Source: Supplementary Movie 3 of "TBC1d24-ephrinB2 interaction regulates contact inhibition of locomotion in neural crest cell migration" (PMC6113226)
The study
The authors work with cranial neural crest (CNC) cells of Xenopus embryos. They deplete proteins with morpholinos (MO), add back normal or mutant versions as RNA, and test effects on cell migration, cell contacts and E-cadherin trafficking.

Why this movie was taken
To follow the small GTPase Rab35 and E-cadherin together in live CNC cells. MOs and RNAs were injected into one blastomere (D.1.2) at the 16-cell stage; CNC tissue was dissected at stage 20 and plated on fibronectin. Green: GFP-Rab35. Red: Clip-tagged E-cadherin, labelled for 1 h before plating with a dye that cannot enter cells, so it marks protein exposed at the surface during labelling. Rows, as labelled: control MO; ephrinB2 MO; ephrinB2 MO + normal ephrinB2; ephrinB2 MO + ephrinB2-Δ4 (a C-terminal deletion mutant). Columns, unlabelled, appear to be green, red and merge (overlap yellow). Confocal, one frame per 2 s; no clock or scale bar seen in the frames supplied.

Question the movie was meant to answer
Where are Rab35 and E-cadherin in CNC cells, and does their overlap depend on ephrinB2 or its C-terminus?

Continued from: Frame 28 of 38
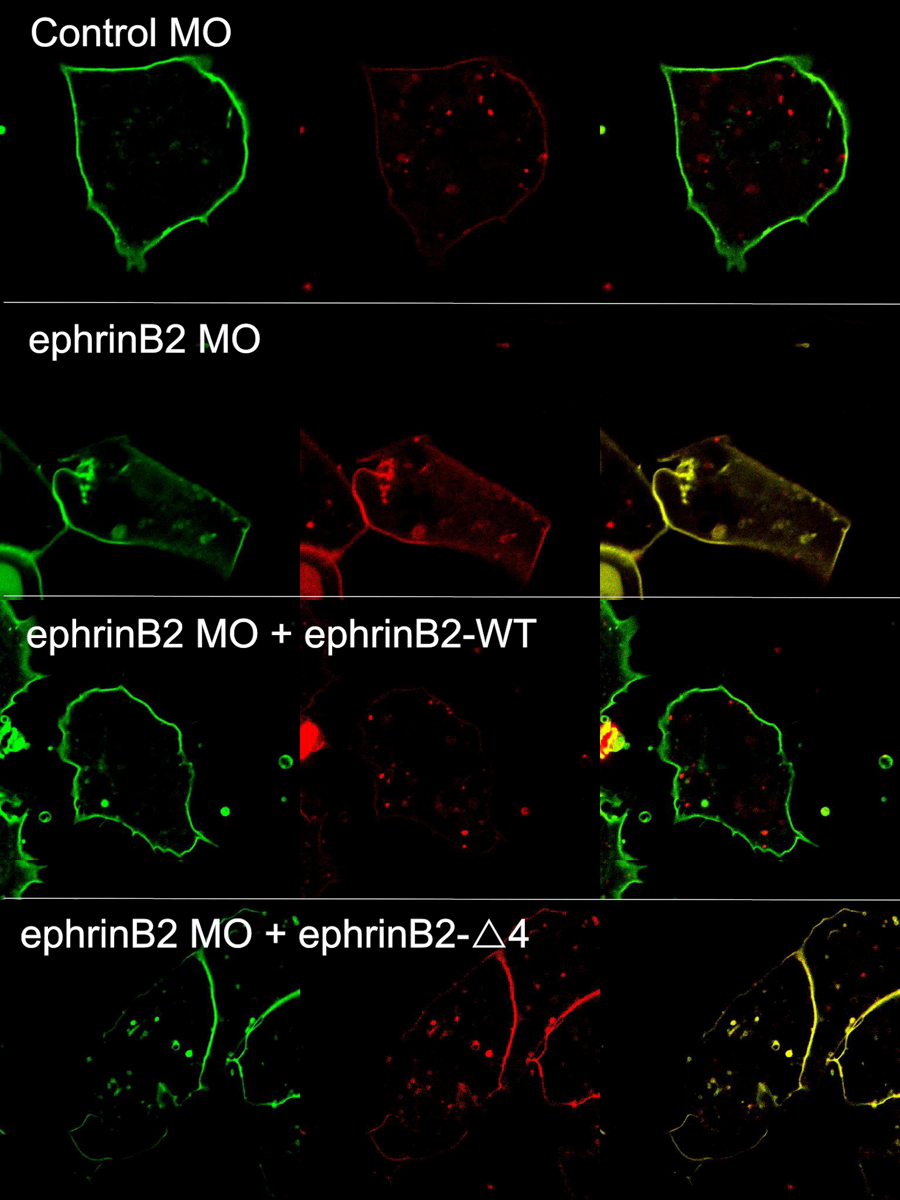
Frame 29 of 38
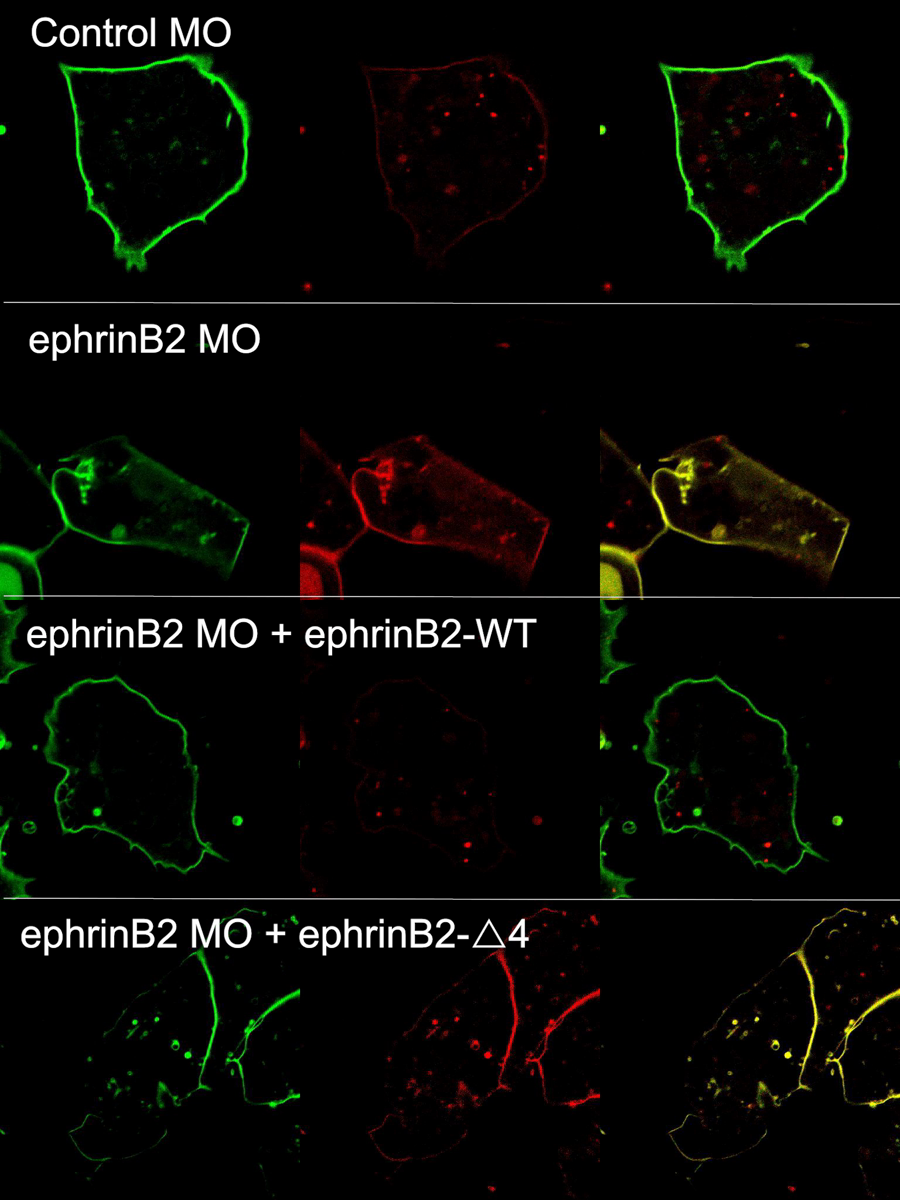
The cell rescued with normal ephrinB2 now shows a second rounded bulge, on the flank facing the neighbour and opposite the first bleb. The first bleb has flattened to an almost straight, ragged stretch of edge. Rab35 marks the new bulge's thin rim and several fine curved threads just inside, which carry little visible cadherin. This is probably a new bleb where membrane has lifted away, with the threads being folds, tubules or attachments to the old cortex, though a ruffle would be hard to exclude. The cell's apparent growth is not spreading: this row's magnification rises by about 15% and its framing and brightness change together, so time may be missing and neither the new bulge's speed nor the first bleb's final retraction can be judged. Cadherin puncta are dimmer, but those visible still mostly lack Rab35.

In the control, the Rab35-positive rod inside the edge shortens slightly, and the adjacent edge and corner sheet thicken, as if a new lamella is starting there; the rod carries no cadherin. Cadherin puncta lie near the edge without obvious fusion. The double-positive arch and comb without ephrinB2, and the Δ4 cell's overlapping vesicles and border, change little.

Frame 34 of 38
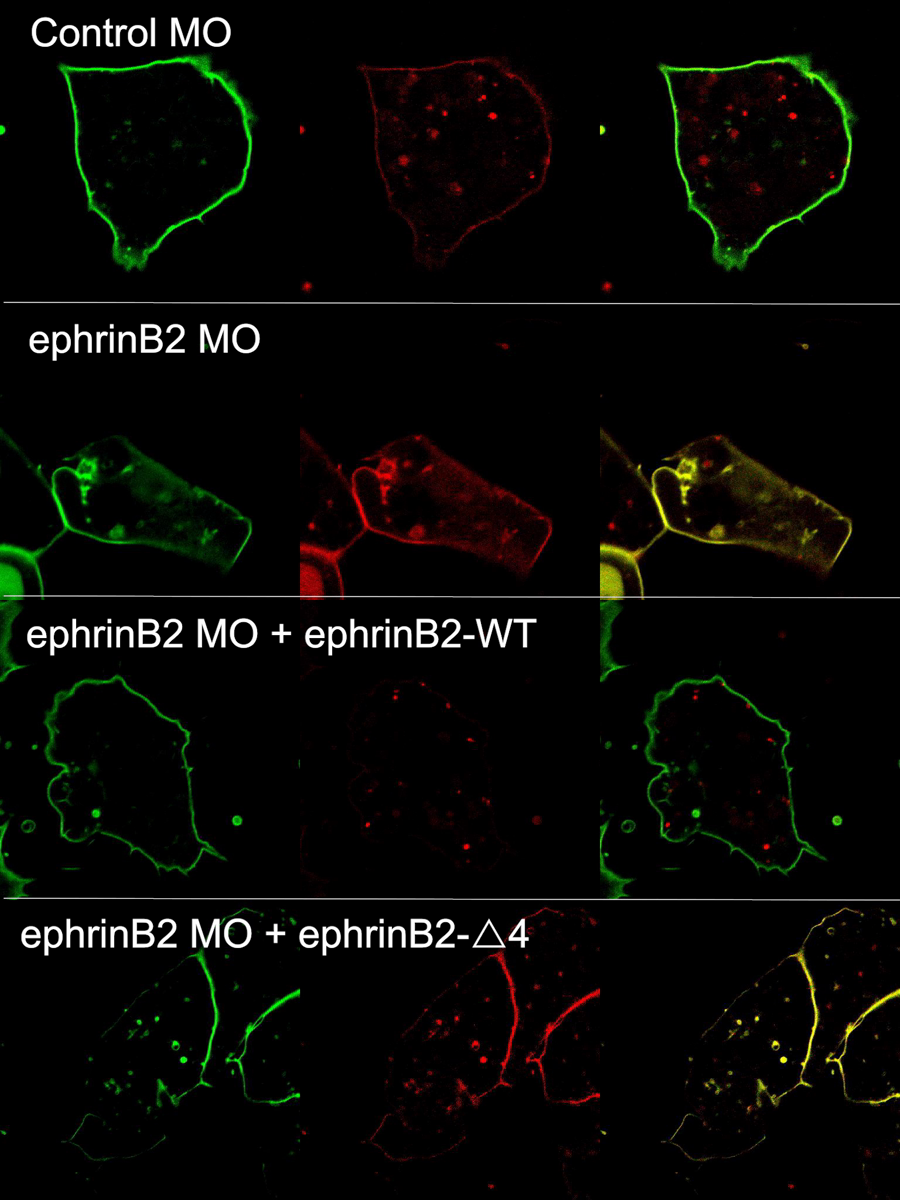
The cell rescued with normal ephrinB2 is inflating its second bulge into a rounder bleb. Its Rab35-lined rim moves outward in the first 2–4 s, pauses, then advances again in the last 2 s, while a smaller lobe swells on the adjoining edge. Stepwise, neighbouring swellings fit pressure escaping through weak points in the actin cortex, which is unlabelled. The Rab35 threads stay inside the bleb with one small cadherin-positive spot among them. Other cadherin puncta shift elsewhere, mostly without Rab35, and one reaches the margin beside the bleb by the end without visible fusion.

In the control, the Rab35-positive rod shrinks and disappears from view, while a Rab35-rich sheet spreads along the edge outside it. The rod may have merged, broken up or left focus; the sheet is probably a new lamella. Internal cadherin puncta brighten, but so does a particle outside the cell, so a focus shift is likelier than cadherin delivery.

Without ephrinB2, the straight free end bows outward and a double-positive structure near it becomes branched, possibly as tubules rearrange or enter focus. The arch and comb persist. In the Δ4 cell, the strand joining the contact to the V-shaped structure brightens with both proteins, perhaps as that edge comes into focus.

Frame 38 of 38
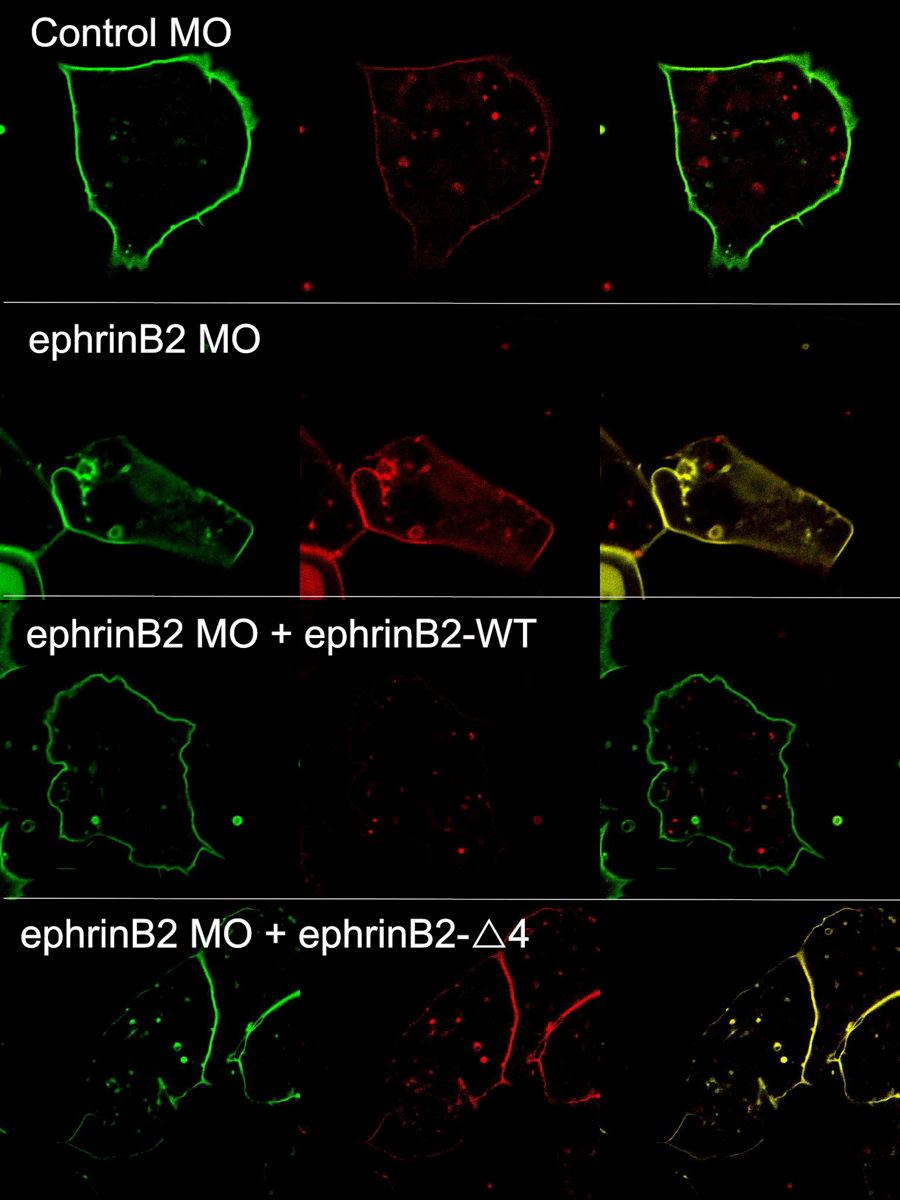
The cell rescued with normal ephrinB2 keeps its second bleb while its outline deforms elsewhere. The Rab35-lined bulge stays smooth and is barely smaller at the end, so its growth has stopped but withdrawal has hardly begun. In the last 2 s a broad lobe swells from another margin, and a corner of the far flank becomes sharper. The lobe is probably another bleb, although actin is not labelled. Cadherin puncta near the second bleb's base and elsewhere still mostly lack Rab35.

Without ephrinB2, the branched double-positive structure near the free end separates into two spots, consistent with tubule fragmentation or loss of focus. A vesicle near the cell margin shows a clearer ring, so both signals lie on its limiting membrane. The arch and comb persist.

In the control, the Rab35-rich sheet extends further along one edge. Cadherin puncta lie just inside the edge beyond it without visible fusion, and small Rab35-positive spots sit inside the broad foot. The Δ4 cell keeps its overlap.

Across the movie, separation holds only in the control and normal-ephrinB2 cells. This supports a role for the ephrinB2 C-terminus. With one main example each, nearly proportional channels in the overlapping cells and no TBC1d24 label, it does not establish the mechanism.

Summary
In cranial neural crest cells, E-cadherin taken in from the surface can be degraded or returned, and Rab35 is thought to favour return. In control and normal-ephrinB2 cells, Rab35 lines the plasma membrane while labelled cadherin sits mainly in separate internal puncta throughout. Without ephrinB2, or with Δ4, the two share vesicles, cell edges and contacts. Every fifth image repeats the one before, so the 38 frames hold 30 time points, about 58 s at 2 s each.

Within this pattern, membranes keep moving. The ephrinB2-depleted cell's double-positive ring, probably a bleb on the outer side of its margin, is withdrawn by about 16 s; the margin then bulges outward into an arch by 40 s beside a persistent comb. The rescued cell blebs from about 20 s and starts to withdraw that bleb near 38 s. A second bleb is present on the opposite flank at 44 s and remains at 58 s, when another lobe appears. A change of magnification at 44 s may hide a time gap, and a focus shift or gap near 22 s clouds the first bleb's growth. The control cell forms a foot from about 26 s and a Rab35-rich sheet from about 36 s; a cadherin-free Rab35 rod also extends inward and vanishes by 52 s. In the Δ4 cell, a large double-positive vesicle moves inward from the contact over the first 16 s.

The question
Partly answered. Frames 1, 11, 26, 29 and 38 show Rab35 mostly apart from E-cadherin puncta in control and rescued cells, but largely coincident in depleted and Δ4 cells. Rescue by normal ephrinB2 but not Δ4 supports dependence on the C-terminus. A companion movie of the same study shows similar separation in another control cell and much greater overlap after TBC1d24 depletion. However, each condition here has essentially one main example, and the overlapping cells also have contacts. In both overlapping rows, the displayed signals keep a ratio near 1:1 across edges and vesicles, as bleed-through would produce; in the depleted cell a diffuse internal haze, unexpected from an impermeant dye, also rises in both channels. Real co-localisation is not excluded, and some cadherin-only puncta show that overlap is incomplete. Recycling direction, Rab35 activity and TBC1d24 involvement are not shown.

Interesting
1. Without ephrinB2, a double-positive comb persists beside a margin that withdraws one bulge and then arches outward (frames 1–38). It is probably membrane folded at the bulge's base, but could be a tubular recycling compartment. I am confident it persists, but unsure what it is. Fast z-stacks, a dye quenched from outside, or electron microscopy would show whether it opens to the surface.

2. The rescued cell blebs repeatedly. Rab35 on the first bleb's rim is less than half as bright as on the adjoining edge, suggesting unfolding of existing membrane, with moderate confidence. Cadherin puncta enter the bleb (frames 19–26) without visibly loading its rim. Any link to ephrinB2 is weak from one cell. Actin and myosin reporters, with bleb counts across many cells in all conditions, would test both.

3. In the control, a Rab35-positive, cadherin-free rod grows inward from the edge, separates from it in this plane and disappears (frames 23–34), as a lamella forms outside it. It may be a tubule pinched from the surface or a fold leaving focus; confidence is low. Fast z-stacks with a membrane dye and an endocytic marker would distinguish these.

